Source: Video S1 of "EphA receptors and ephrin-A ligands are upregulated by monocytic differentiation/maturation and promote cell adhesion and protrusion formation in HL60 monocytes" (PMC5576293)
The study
The authors differentiate the human promyelocytic leukemia line HL60 into monocytes with 1α,25-dihydroxy-vitamin D3 (50 nM, 3 days) plus TNFα (5 ng/mL, last day). They ask whether EphA and ephrin-A signalling affects how these cells behave on a surface coated with integrin ligands.

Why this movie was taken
It is the time-lapse version of a stripe assay. EphA2-Fc, a fusion protein that binds ephrin-A ligands on cells, was adsorbed to a coverslip in stripes about 0.48 mm wide; control Fc and then Matrigel (mainly laminin and type IV collagen) were added over the whole surface. The field spans one border: EphA2-Fc plus Fc and Matrigel on the left, Fc and Matrigel only (control) on the right. Single-panel phase contrast, no fluorescent marker; images every 2 min for about 16 h, starting a few minutes after seeding. No printed clock or scale bar.

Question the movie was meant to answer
How do the cells distribute, move and change shape over time on each of the two surfaces and at the border between them?

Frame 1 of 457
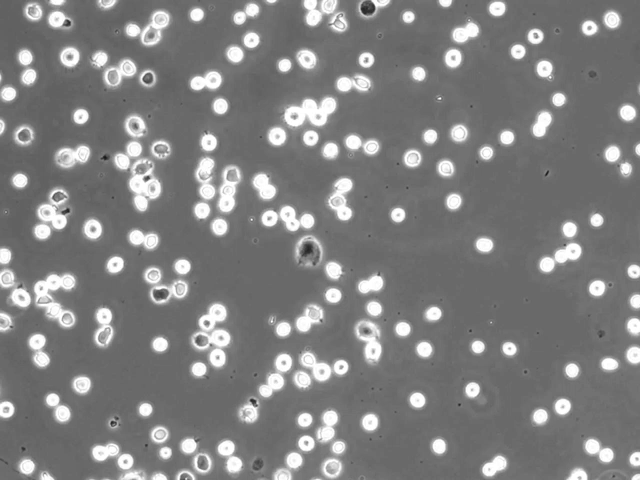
The cells are HL60 promyelocytes that vitamin D3 and TNFα have pushed toward a monocyte state. Monocytes hold a matrix through integrins, here offered laminin and collagen IV in Matrigel; bound integrins anchor actin, letting a cell flatten, protrude and crawl. These cells can also carry ephrin-As, GPI-anchored ligands with no cytoplasmic tail. Immobilised EphA2-Fc can bind them, acting as a physical tether and possibly signalling back into the cell through membrane partners ("reverse" signalling). Because Fc and Matrigel cover both sides, the border asks what EphA2 contact adds to integrin-based adhesion and motility.

Minutes after seeding, most cells are still settling and have barely engaged the substrate: they are round and thick, hence strongly refractile in phase contrast. The two sides already differ, however. Cells are denser on the EphA2-Fc side, some in small clumps, and a minority there are darker, angular or fringed with short protrusions, suggesting that they have begun to attach and flatten. Control cells are sparser and nearly all round. Early capture by EphA2-Fc could explain this, but so could uneven seeding, and one frame cannot show migration. The few large, dark, granular cells may be well-spread or dying; their later behaviour should tell.

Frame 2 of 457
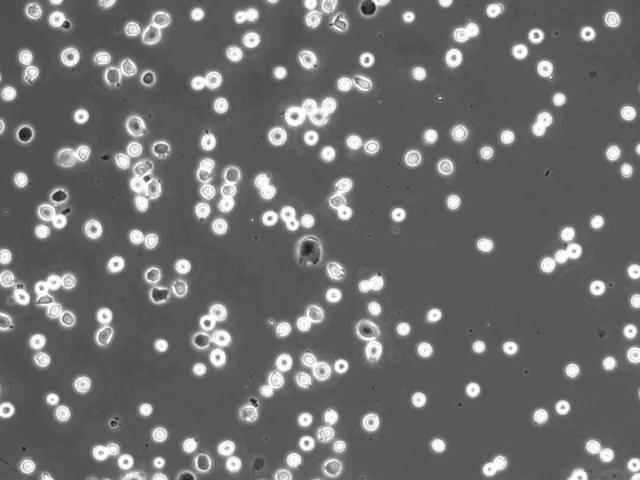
Cells on the EphA2-Fc side are starting to engage the surface, while control cells mostly remain round. Over these two minutes, several cells on or near the coated stripe become more angular, oval or pointed, and a few lose refractility and darken. That fits early flattening and actin-driven protrusion, probably with integrins gripping Matrigel and perhaps helped by ephrin-A binding to EphA2-Fc. The whole field also dims, so weaker halos alone are not evidence of spreading.

Most control cells keep their outline, and one that was fringed has become rounder. Several round cells there shift slightly without elongating or forming a front, more like loosely held cells nudged by fluid than crawling; one or two on the coated side do the same.

A few cells on the coated side are now dark, smooth discs, one of them angular before. They may have flattened quickly or lost membrane integrity. No cell has clearly crossed the border, so the density difference still reflects seeding or early capture.

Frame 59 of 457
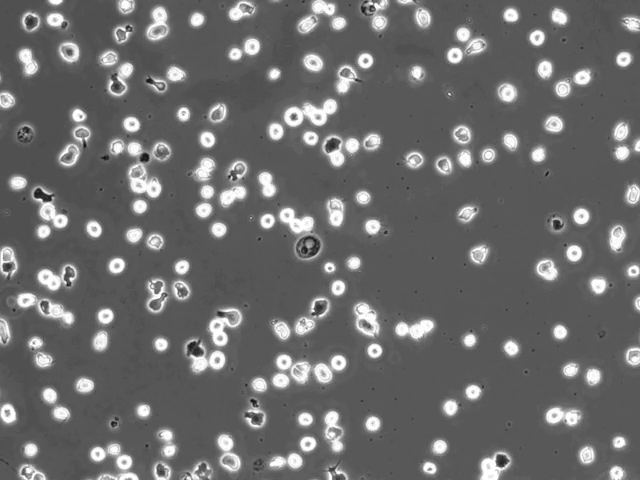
Over nearly two hours, the monocytes go through a burst of spreading and then partly pull back. On EphA2-Fc the dark, angular, flattened cells appear within about 10 minutes and peak near 40; a smaller wave on the control side peaks later, near 50 minutes. So Matrigel alone supports spreading, presumably through integrins, but more slowly and in fewer cells. Many then round up again, probably as actomyosin contraction outweighs new adhesion.

A subset on the coated stripe stays dark, and several cells there are now stretched into bodies with narrow necks or tails, as if the rear cannot let go. Many round neighbours barely move, whereas more control cells shift position, some becoming compact and pointed. They move with no common direction, and none can be followed into the stripe. That contrast fits EphA2-Fc tethering cells through ephrin-A, even without spreading, although weak motility could also explain the stationary cells. The border density difference largely persists.

One smooth dark disc noted earlier has become granular and stayed put, so it was probably dying. The large dark cell has rounded and looks vacuolated, perhaps also failing.

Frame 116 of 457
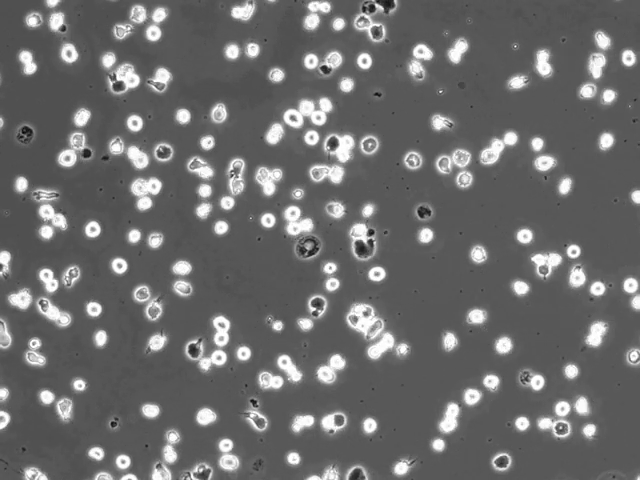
The monocytes now behave differently on the two surfaces: control cells have become mobile and travel mostly toward the border, while many on EphA2-Fc are held in place. Control cells pause, pair and part, some trailing fringed tails, yet on average they move about two cell widths per hour toward the stripe. Loose dark, granular bodies sweep the same way roughly ten times faster. A slow current therefore probably carries live cells whenever their weak Matrigel adhesions let go, on top of any crawling; a few near the border barely move.

At least eight control cells can be followed over the border and none back, and one dark body crosses and lodges beside a stripe cell. One arrival turns from refractile to a long, dark, spread body within about four minutes of reaching the border, then shortens within about 20. Integrins may thus engage almost at once where EphA2-Fc also binds ephrin-A.

Deeper in the stripe, many round cells keep their positions, so anchorage does not require spreading. Several stretched cells shorten; one draws out a long, thin tail before compacting, as if its rear releases late. That strengthens the case for ephrin-A tethering, though reduced motility through reverse signalling remains possible.

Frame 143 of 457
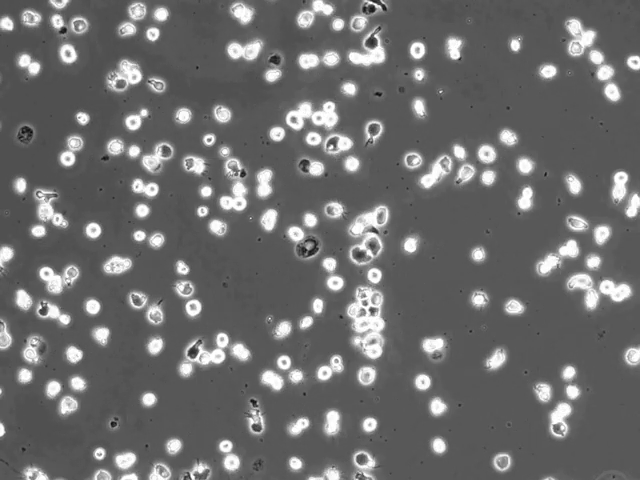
The border has become a trap: monocytes collect along the edge of the EphA2-Fc stripe, turning scattered clumps into a broken column over about 54 minutes. At least six control cells can be followed in and none out, so the density difference now partly reflects capture. They arrive along the heading of loose dark bodies, so the slow current probably delivers many of them; binding to EphA2-Fc through ephrin-A at first contact would then keep them, as many cells deeper in the stripe still barely shift. The straight outer face suggests that the coating sets where they stop, though extra protein or a ridge at the stripe edge could also hold cells.

Several column cells flatten into dark, angular bodies packed against neighbours, including a bright pair that does so within about 10 minutes of arriving. Control cells still repeatedly pair and part, though a few stay put.

One dark, granular, probably dying cell travels several cell widths toward the border beside bright partners, but more slowly than solitary dark bodies, so its partners may be braking its drift as much as towing it. One solitary body crosses the border and lodges beside a stripe cell while others sweep on, so the stripe does not hold everything that touches it.

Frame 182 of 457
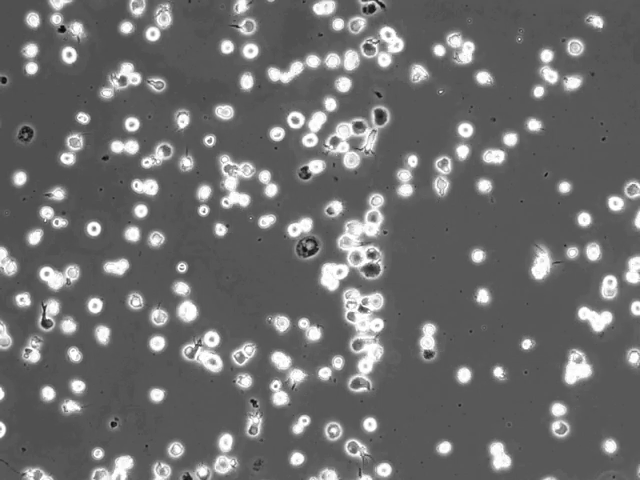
The border trap is holding, and the monocytes caught there are spreading. Over about 78 minutes the column persists and fills in, thickening mainly into the EphA2-Fc side, while a looser cluster builds farther along the edge. At least seven more control cells can be followed in and none out. Its outer face stays straight, again pointing to the coating. Several border cells become dark and angular or disc-like; one that has just reached the column spreads within about two minutes, so spreading here need not wait for long confinement. Integrin engagement beside ephrin-A binding is the likely cause. Contraction continues: deeper in the stripe, one stretched cell keeps its thin neck for about an hour, while many round cells scarcely move.

Control cells gather into groups of several, break up and regroup within tens of minutes, so their contacts with each other are too brief to halt them.

Loose dark, probably dead bodies keep drifting toward and through the stripe, on the heading shared by the control cells' slower net movement, which supports delivery by slow flow. The dark cell with bright partners has stalled short of the border, so those partners probably anchor it against that flow.

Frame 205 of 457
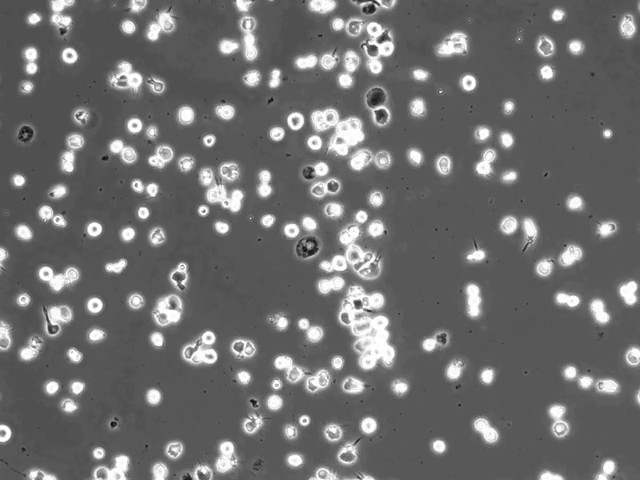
The trapped monocytes are still held along the EphA2-Fc edge and more are joining, but they keep contracting and rearranging. Over about 46 minutes at least five control cells can be followed in and none out; the lower column packs tightly while its middle loosens. Farther along the edge, spread cells draw together into a compact, refractile clump, as if tethering limits escape without stopping actomyosin. Deeper in the stripe, many round cells and the necked cell remain in place, though some neighbours gather into a new cluster, so anchorage is not absolute.

Control cells keep pairing, forming short chains and separating, still with a net movement toward the stripe. Thin dark tails appear and vanish within tens of minutes, probably retraction fibres whose weak integrin attachments soon release.

One dark border cell enlarges into a smooth disc, and a cell within the stripe gains a pale, balloon-like rim. Both may be swelling as their membranes fail, so some dark discs I earlier counted as spreading may be dying. The partnered dark cell shifts along and slightly away from the border as its bright partner changes sides. Solitary dark bodies still drift borderward, so here a live neighbour is probably pulling it against the flow.

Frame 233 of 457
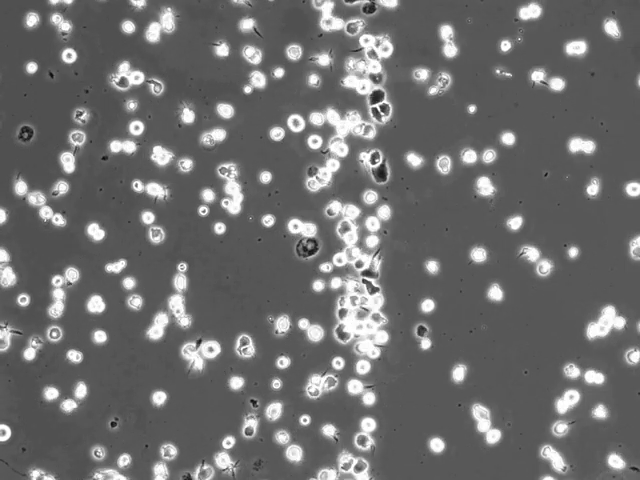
The EphA2-Fc edge is capturing monocytes faster: over about 56 minutes at least nine control cells can be followed in and none out, gaps close and the broken column becomes nearly continuous, still with a sharp outer face. A bright pair of control cells moves up to the edge and merges with the column.

Contact and spreading are closely linked. One arriving cell turns dark and flat within about two minutes of reaching the edge and rounds again within 20. Among cells already there, one on the column's inner side spreads and then contracts within about half an hour, so contact permits spreading without making it permanent. The enlarged dark disc has become angular beside its neighbour, which fits a living, spread cell better than the membrane failure I suggested. Deeper in the stripe, the necked cell finally loses its long neck, probably as its rear adhesion releases.

Control cells keep moving with short-lived tails and a net course toward the stripe, but one cluster lasts over 40 minutes, so their contacts are not always as brief as I said. The partnered dark cell edges borderward, still beside a bright cell.

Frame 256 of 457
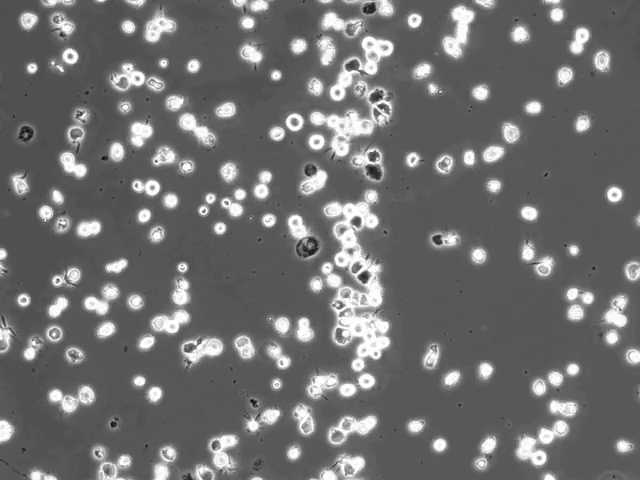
The border trap pauses: over about 46 minutes the EphA2-Fc edge keeps its crowd and sharp outer face, but the column does not clearly thicken and its far lower end loosens. Capture has not stopped, since at least four control cells can be followed in and none is seen to leave. Arrivals are probably offset by tighter packing and by some cells slipping deeper into the stripe rather than by escape, although departures from the crowd would be hard to trace.

Among the held cells, one dark, drawn-out border cell shortens and rounds while another darkens and flattens nearby, so spreading and actomyosin contraction continue. Deeper in the stripe, many round cells stay fixed, though one tight group separates.

Control cells remain motile, with a net movement toward the stripe: a cluster of about five opens into a chain and then scatters, showing that their mutual adhesion yields to crawling and drift.

The partnered dark cell first lingers, then travels about six cell widths along and slightly away from the border, with a bright cell beside it while nearby debris stays fixed. That course opposes the borderward drift of loose bodies, so a live partner is probably pulling it.

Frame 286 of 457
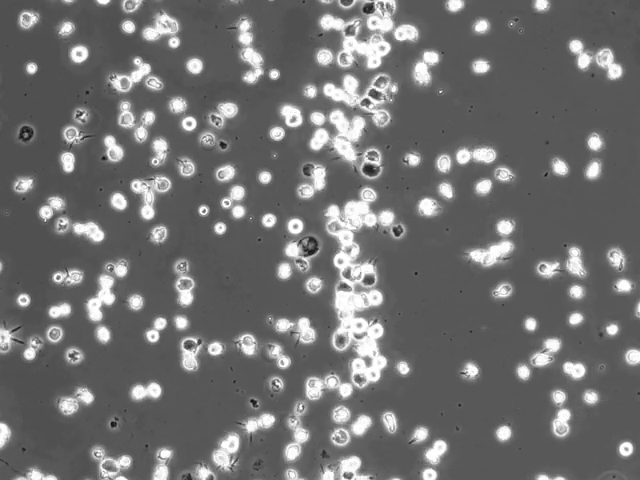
The border crowd grows a little again over this hour: at least five control cells can be followed into the EphA2-Fc edge and none out, while held monocytes keep exchanging places. The far lower column fills in, while cells near its other end bulge beyond the outer face about half an hour in, then no longer form that bulge. I cannot tell whether they joined or left. Two dark, flat pairs persist, although one member regains refractility, so tethered cells can still contract. Deeper in the stripe, several isolated round cells stay fixed while others gather into chains.

Most control cells keep regrouping as they move toward the stripe; one cluster stretches out with thin trailing fibres, probably integrin attachments resisting retraction. Yet a neighbouring pair stays almost in place, so Matrigel alone can hold some cells.

A solitary dark body crosses the control side at about four cell widths per 10 minutes and passes over the edge, as expected for passive drift. The partnered dark cell behaves differently: it first backtracks, then travels to just outside the border while its bright companion shifts around it. That fits drift restrained or redirected by a live cell better than free transport, though the companion's identity is uncertain.

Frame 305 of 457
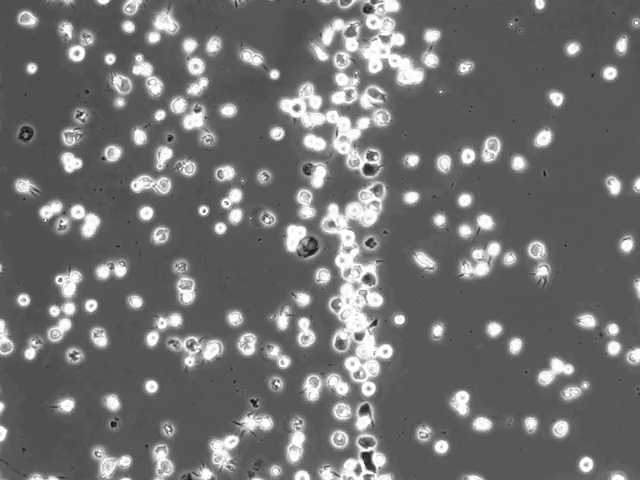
The EphA2-Fc edge is still capturing cells, and newcomers spread as they join. Over about 38 minutes the column's lower end, loosely filled before, gains a line of dark, flattened cells along the edge. Bright control cells can be followed up to this stretch, including an elongated one that lay just outside, and dark, angular bodies appear where they stop within a few minutes. A cell near the middle of the column, beside which bright cells had just arrived, likewise darkens within about two minutes. Spreading so soon fits contact that promotes adhesion at once, presumably ephrin-A binding beside integrin engagement with Matrigel. It remains reversible: farther up, one of the dark, flat pairs loses its form as its cells brighten, probably through contraction.

Near the other end, control cells gather into a group that now abuts the column and bulges beyond its face, so cell-cell contact may add to capture.

The partnered dark cell reaches the column's outer side in roughly 20 minutes, then nearly stops. If dead, it could be held passively by its own ephrin-A or by trapped neighbours.

Control cells keep regrouping, with short-lived dark tails, while many round cells deeper in the stripe stay fixed.

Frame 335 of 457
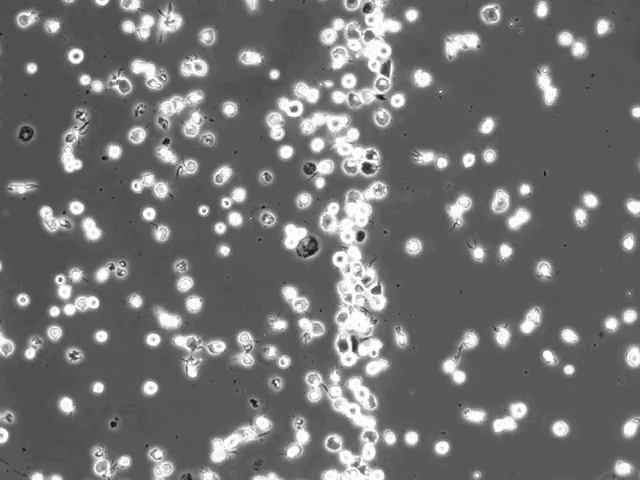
The EphA2-Fc edge keeps its crowd over this hour and still takes cells in: at least four can be followed in and none out of the coated edge. The control-side group that bulged against the upper column stays there for most of the interval, changing members. Then it splits. One cell beside it reaches the edge and lies dark and flat there about four minutes later, another settles against the outer face, one stays just outside, and two or three move off and join others farther out. Touching trapped neighbours is therefore not enough to hold a cell; reaching the coating, where it can bind EphA2-Fc, seems to be what matters.

Spreading again proves reversible. The dark, flat cells at the column's lower end shorten and brighten, while others flatten midway along it, as actomyosin contraction and integrin adhesion keep trading dominance. The partnered dark cell shifts about a cell width into the column and lingers there.

Control cells form a chain, bunch up, then scatter within about 20 minutes; some trail radiating fibres, probably adhesions being peeled off. Many isolated cells deeper in the stripe stay put, although neighbours near its lower part assemble a persistent chain.

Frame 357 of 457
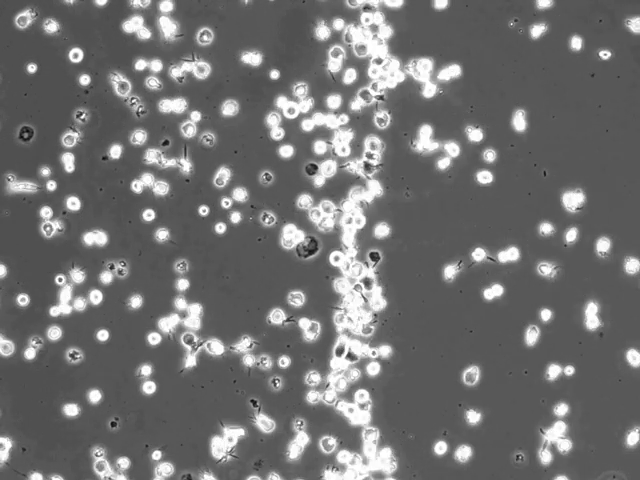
The EphA2-Fc edge remains a stable trap with active contents: over about 44 minutes its crowd persists, while several flattened monocytes in the upper and middle column lose their dark, spread form, mostly late on. One site is left with thin radiating fibres, so actomyosin probably shortened the cells against adhesions not yet released. One dark, flat pair farther down persists.

Near the upper column, control cells string out to the edge, then crowd against it while others regroup outside; in that crowd I cannot separate joining from leaving. Capture seems slower than before: early on, a cell can be followed into the lower column, and none can be followed out.

The partnered dark cell slips back to the column's outer face, so its hold is loose. A second dark, granular body crosses the control side toward and along the border, beside bright cells in some views but apparently alone in others. Control cells as a whole move the same way more slowly, so passive drift probably carries this body, with contacts slowing it at times.

Deeper in the stripe, the chain I called persistent bunches into a fringed clump, while many isolated cells stay fixed. Control cells keep pairing and dropping short-lived tails.

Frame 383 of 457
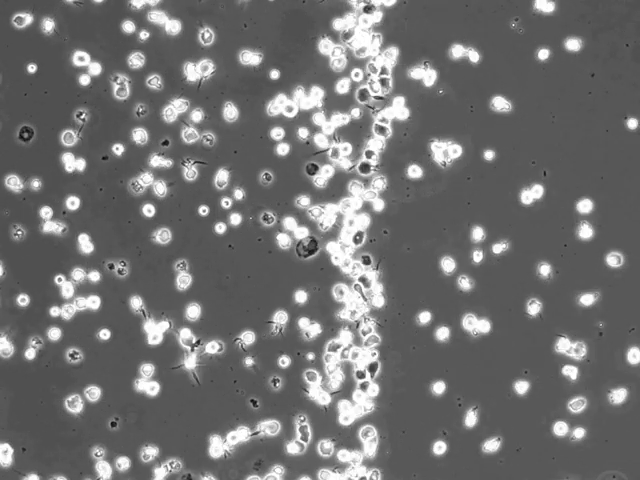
Another round of capture and spreading runs along the EphA2-Fc edge over these 52 minutes. At least four control cells can be followed in, two of them into the upper and lower column. Dark, angular cells reappear in the upper column about 18 minutes in, where bright cells have just joined, and more line that stretch and the lower column by the end. Some of this spreading is therefore probably the newcomers' first grip, with integrins engaging as ephrin-A meets EphA2-Fc, although cells already held may also be re-spreading. The outer face stays sharp.

The control cells crowding the upper column thin out and leave a small group just outside. At least some joined; one may have moved off. The partnered dark cell hardly moves along the column's edge.

Most control cells still cluster and scatter, but one stays in place throughout, extending radiating fibres and then losing most of them. So Matrigel alone can anchor a cell, and anchorage by itself does not identify ephrin-A tethering; the difference is how many cells are held.

Deeper in the stripe, one long flat cell contracts over fibres and rounds, while the fringed clump re-extends into a chain. Many isolated cells remain fixed.

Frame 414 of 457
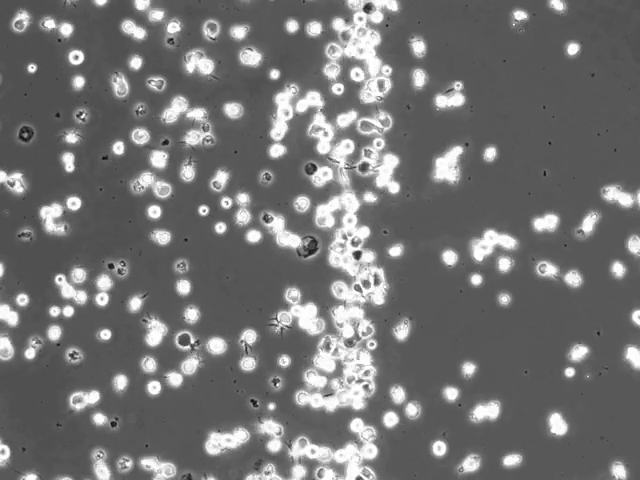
The round of spreading along the EphA2-Fc edge subsides over about 62 minutes while capture continues. Dark, angular monocytes are still numerous midway through, but by the end many in the upper and lower column are compact and refractile. One pale, drawn-out cell and thin dark fibres remain in the upper column, fitting actomyosin contraction against integrin sites that release late. The crowd and its outer face persist, so rounding up does not free most cells; ephrin-A tethering probably holds them when spreading is lost.

At least three control cells can be followed into the middle and lower column. Others gather into a short string leading to the lower column, then loosen, leaving several just outside the edge. Loose dark bodies now drift obliquely, along the border as well as toward it, and the control cells' slower net movement has swung the same way, which ties that movement to the current. Farther out, a cluster forms and lasts about 20 minutes, while a group near the upper column stays nearly in place throughout, changing shape, so Matrigel contacts can also be lasting.

Deeper in the stripe, the star-shaped cell loses its long fibres, probably by retracting them, and the neighbouring chain bunches up. Many isolated cells remain fixed.

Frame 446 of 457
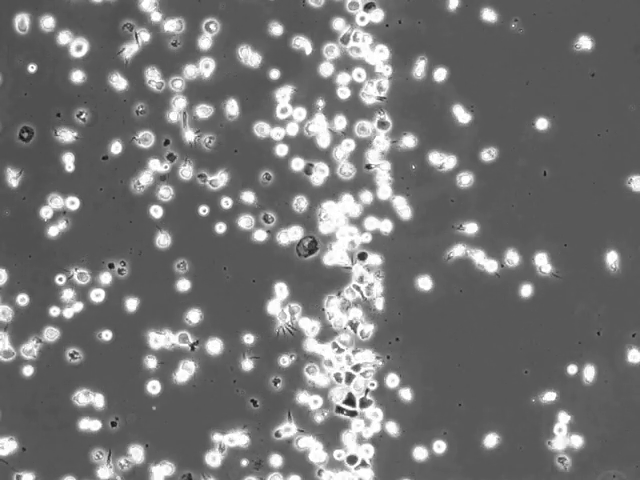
The trapped monocytes start another local round of spreading. Within about 20 minutes, dark, angular cells appear in the lower column, and a patch there is still flat at the end of this 64-minute interval, while the upper column stays mostly compact and refractile. Cells on the same coating are thus out of step, so the coating itself is not dictating the timing. Recent arrivals, local packing or each cell's own balance of integrin adhesion and contraction probably set it.

Control cells keep stringing into a loose chain with short tails, with a net course toward and along the border. One can be followed up to the lower column, where it merges within about 10 minutes; several others still sit just outside.

A dark, granular body crosses the control side in a nearly straight, even path at roughly four cell widths per 10 minutes, with no constant companion. It moves obliquely toward the border, the same general course as the control cells but far faster, so it is probably drifting passively on the current; a second one slows beside a bright cluster, as contact with live cells would do.

Deeper in the stripe, many isolated cells remain fixed, and radiating fibres reappear beneath one cluster.

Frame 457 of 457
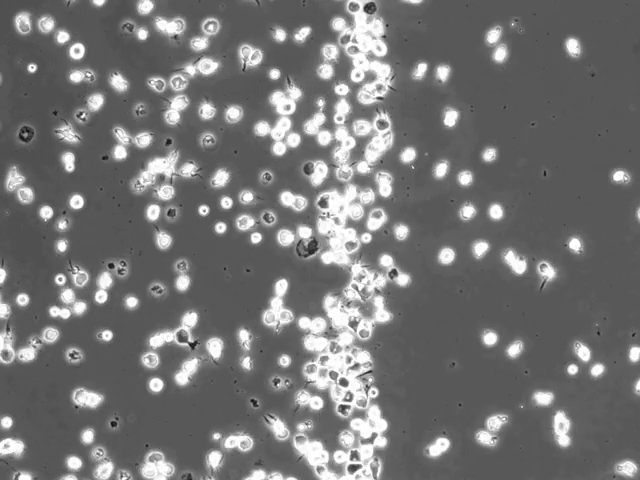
The EphA2-Fc edge ends the 16 hours still taking in monocytes. The few cells waiting just outside the lower column draw up against it, and within about 14 minutes none stands apart. None is seen heading into the empty control area beyond, which fits capture, probably by ephrin-A binding, as for the cells followed in earlier. The hold is imperfect: the partnered dark cell slips about two cell widths outward with bright neighbours, against the drift toward the stripe, so live cells are probably moving it.

The flat patch in the lower column shrinks as its cells contract, yet the crowd stays. Deeper in the stripe, one cluster loses its radiating fibres, while many isolated round cells remain fixed.

Control cells break their chain and scatter, some with brief dark tails. One pair crosses open Matrigel and separates, although a small round cell never moves.

Overall, EphA2-Fc retains cells without locking their shape, whereas Matrigel alone lets most roam and be carried toward the stripe by a slow current. The movie cannot separate tethering from reverse signalling.

